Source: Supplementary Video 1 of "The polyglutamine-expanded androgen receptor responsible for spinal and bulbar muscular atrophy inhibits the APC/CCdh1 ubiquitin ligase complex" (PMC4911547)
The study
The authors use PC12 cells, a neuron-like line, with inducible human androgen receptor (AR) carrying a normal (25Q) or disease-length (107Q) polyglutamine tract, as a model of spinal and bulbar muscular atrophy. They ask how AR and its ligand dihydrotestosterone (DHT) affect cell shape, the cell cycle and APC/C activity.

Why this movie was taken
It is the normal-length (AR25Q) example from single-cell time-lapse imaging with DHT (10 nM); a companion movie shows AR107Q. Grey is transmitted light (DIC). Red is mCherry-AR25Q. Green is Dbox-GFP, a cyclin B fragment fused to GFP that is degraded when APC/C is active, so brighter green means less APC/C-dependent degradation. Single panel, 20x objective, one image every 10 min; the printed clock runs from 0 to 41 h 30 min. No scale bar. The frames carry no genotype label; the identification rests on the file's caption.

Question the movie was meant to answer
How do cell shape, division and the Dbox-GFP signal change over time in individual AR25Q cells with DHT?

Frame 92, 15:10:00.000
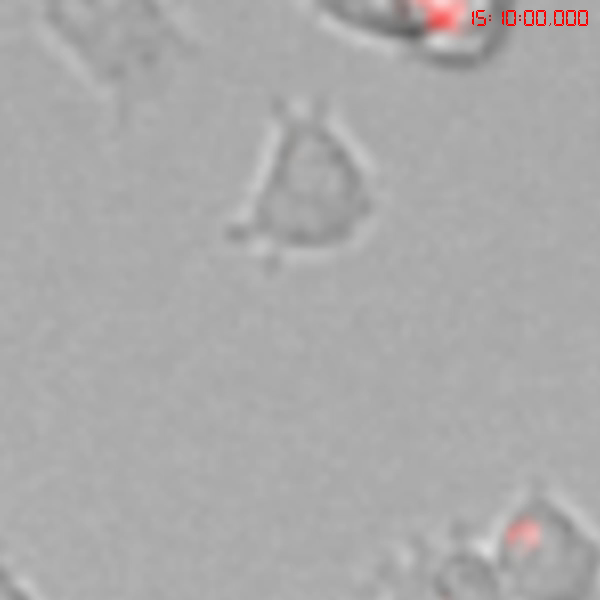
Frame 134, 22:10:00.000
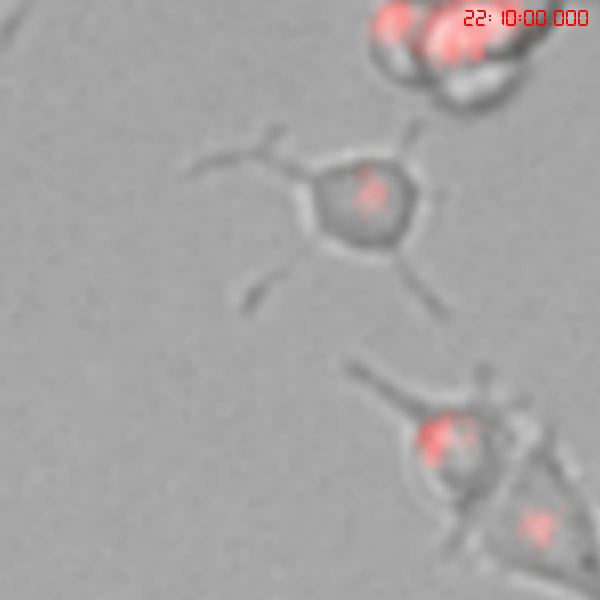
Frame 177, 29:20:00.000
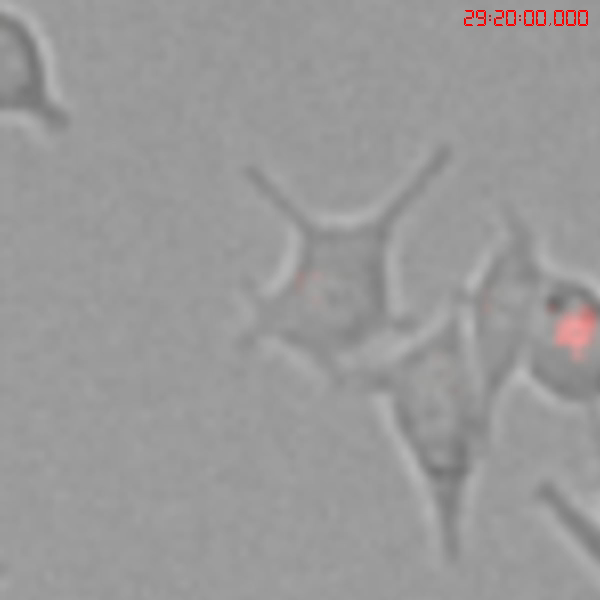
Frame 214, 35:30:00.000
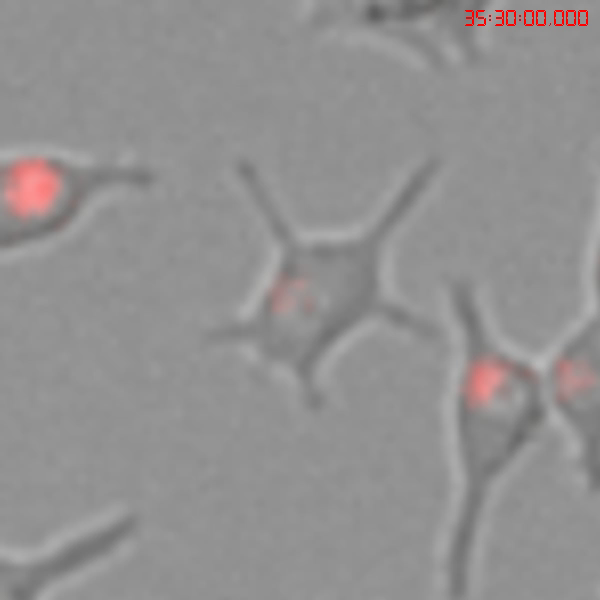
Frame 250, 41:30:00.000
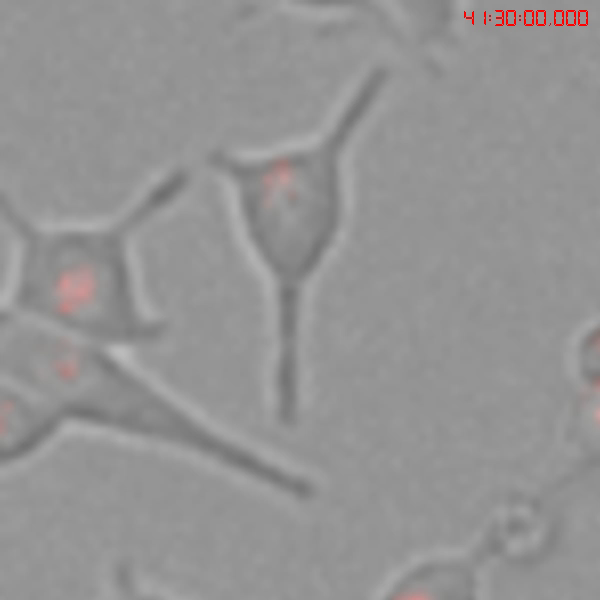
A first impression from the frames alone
One process emerges from a row of small spikes on a concave edge and replaces a much older process. Seen: the edge is smooth at 36:40, carries several small regularly spaced projections at 37:50 (frame 228), and has one process near the middle at 39:00 (frame 235). That process continues as the long one at 40:10 and 41:30, while the older process beside it is lost. Known: concave edges held between adhesions usually carry contractile actin arcs and protrude little. Inference: local release of tension allowed several filopodia, one was stabilised, and the winner took over. It is a compact example of one process winning as a cell becomes two-ended.

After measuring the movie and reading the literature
Cell swaps an old arm for new one
In one nerve-like cell, a new arm grew from the smooth edge between two old arms and, about three hours after the first sign of it, the older arm beside it abruptly disappeared.

What cannot be tested comes first. There is one cell and one event, no cytoskeletal or adhesion label, no inhibitor and no untreated movie, so cause is open and nothing links this to the androgen receptor.

The event itself is real. The upper edge of the followed AR25Q daughter, between two straight processes, was smooth for about nine hours: a measure of breaks in its bright halo never exceeded 10.2 in 54 frames. From frame 222 to 234 it was 12.8-27.6 in 11 of 13 frames. Frames 227 and 232 fall within the control range, as do 220 and 221, so the onset is best put at 222. By 231-235 a process stands there. Whether the spike of 222 is the very same object is likely but unproven: its position scatters as much relative to the body as in the image.

The reported row at 228 is two spikes, the second brief and weak. The main one had been present for about an hour. Several equal competitors, or regular spacing, are therefore not supported.

The older process is not the new one at another angle. Both are visible in frames 231-240. The old tip stays at x 431-449 in all 25 frames 216-240 and is absent in 241-245, while the new tip continues. The old process can be followed back to about frame 142, roughly 16 hours earlier. It vanishes within one interval, leaving a kink on the new shaft. Two lower processes were lost at 226-227 and 236-237, and an upper-left stub remains at the end.

Two explanations lose ground. Loss of a neighbour did not start the spike, which came about 40 minutes earlier. Nor does advance of the edge suffice: in frames 160-165 the same edge came up to the same tips and stayed smooth. Local release of tension remains an untested inference.

The AR107Q movie (0 of 1) shows no such replacement in the frames viewed. Fig 5D shows this cell before and after, but the paper does not describe the change. The nearest paper opened, PMC8714070, shows filopodium-derived branches persisting; loss of a neighbour during growth is also known. This is an ordinary example of process turnover, good for illustration and weak as a finding.

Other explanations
(a) Old process swung to a new angle: rejected; both present in 231-240, old tip fixed to 240, new tip continuous across its loss. About 3%.
(b) Many equal spikes, one winner: weak; one main spike came first and only one or two others were seen, in about 227-229. About 10%.
(c) Local release of tension started the spike: untested. Loss of a neighbour as first trigger fails on order: spike clear at 222, lower-right process lost at 226-227, shortening slightly from 223. Release could have helped later growth. About 15%.
(d) Competition for material, new starving old: untested; the old tip stays fixed until abrupt loss rather than shrinking slowly, but 10-min sampling hides a fast retraction. About 15%.
(e) The spike of 222-226 and the final process are different filopodia at about the same site: not excluded. About 20%.
(f) Focus or halo artefact: rejected for the process; 54 control frames show no gap above 10.2. About 2%.
These are not mutually exclusive and do not sum to 100%.

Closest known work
Nearest opened: PMC8714070, hippocampal neurons, phase contrast every 10 min: branches starting as filopodia mostly persist, those from lamellipodia or splitting collapse. Same: filopodium-like precursor gives a lasting process. Differs: branches on neurites of primary neurons; here a cell-body edge in a PC12 cell. Left as new: only the setting and the order of events in one cell.
PMC3911915 (opened): tubulin model and cited experiments where growth of one branch goes with withdrawal of a neighbour. Differs: branches of a neuritic tree, gradual.
PMC13538037 (opened in part): alternating neurite extension and retraction before one is favoured, cortical neurons.
PMC11391768 (opened): states the standard sequence from filopodia and lamellipodia to neurite.
PMC12527913 (abstract only): purse-string movement at concave epithelial edges; background only.

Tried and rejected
Claim that the spike keeps a fixed place on the body: dropped, SD 7.3 px against 7.7 px in the image. Body advance as the cause: dropped, edge advanced in 160-165 without spikes. Loss of lower-right process as first trigger: dropped on timing. Automatic body segmentation and tip values failed in several frames (164, 184, 219, 226, 235; tip locked at x=394 on the old process in many frames up to 234; also wrong at 237-238) and those are not used. Gap peaks left of x about 305 were path errors, except the second spike at about 301-304 in 228-229, which is visible by eye. Ten searches (31-33 are nine of them) cover open-access titles and abstracts only; nine were used.

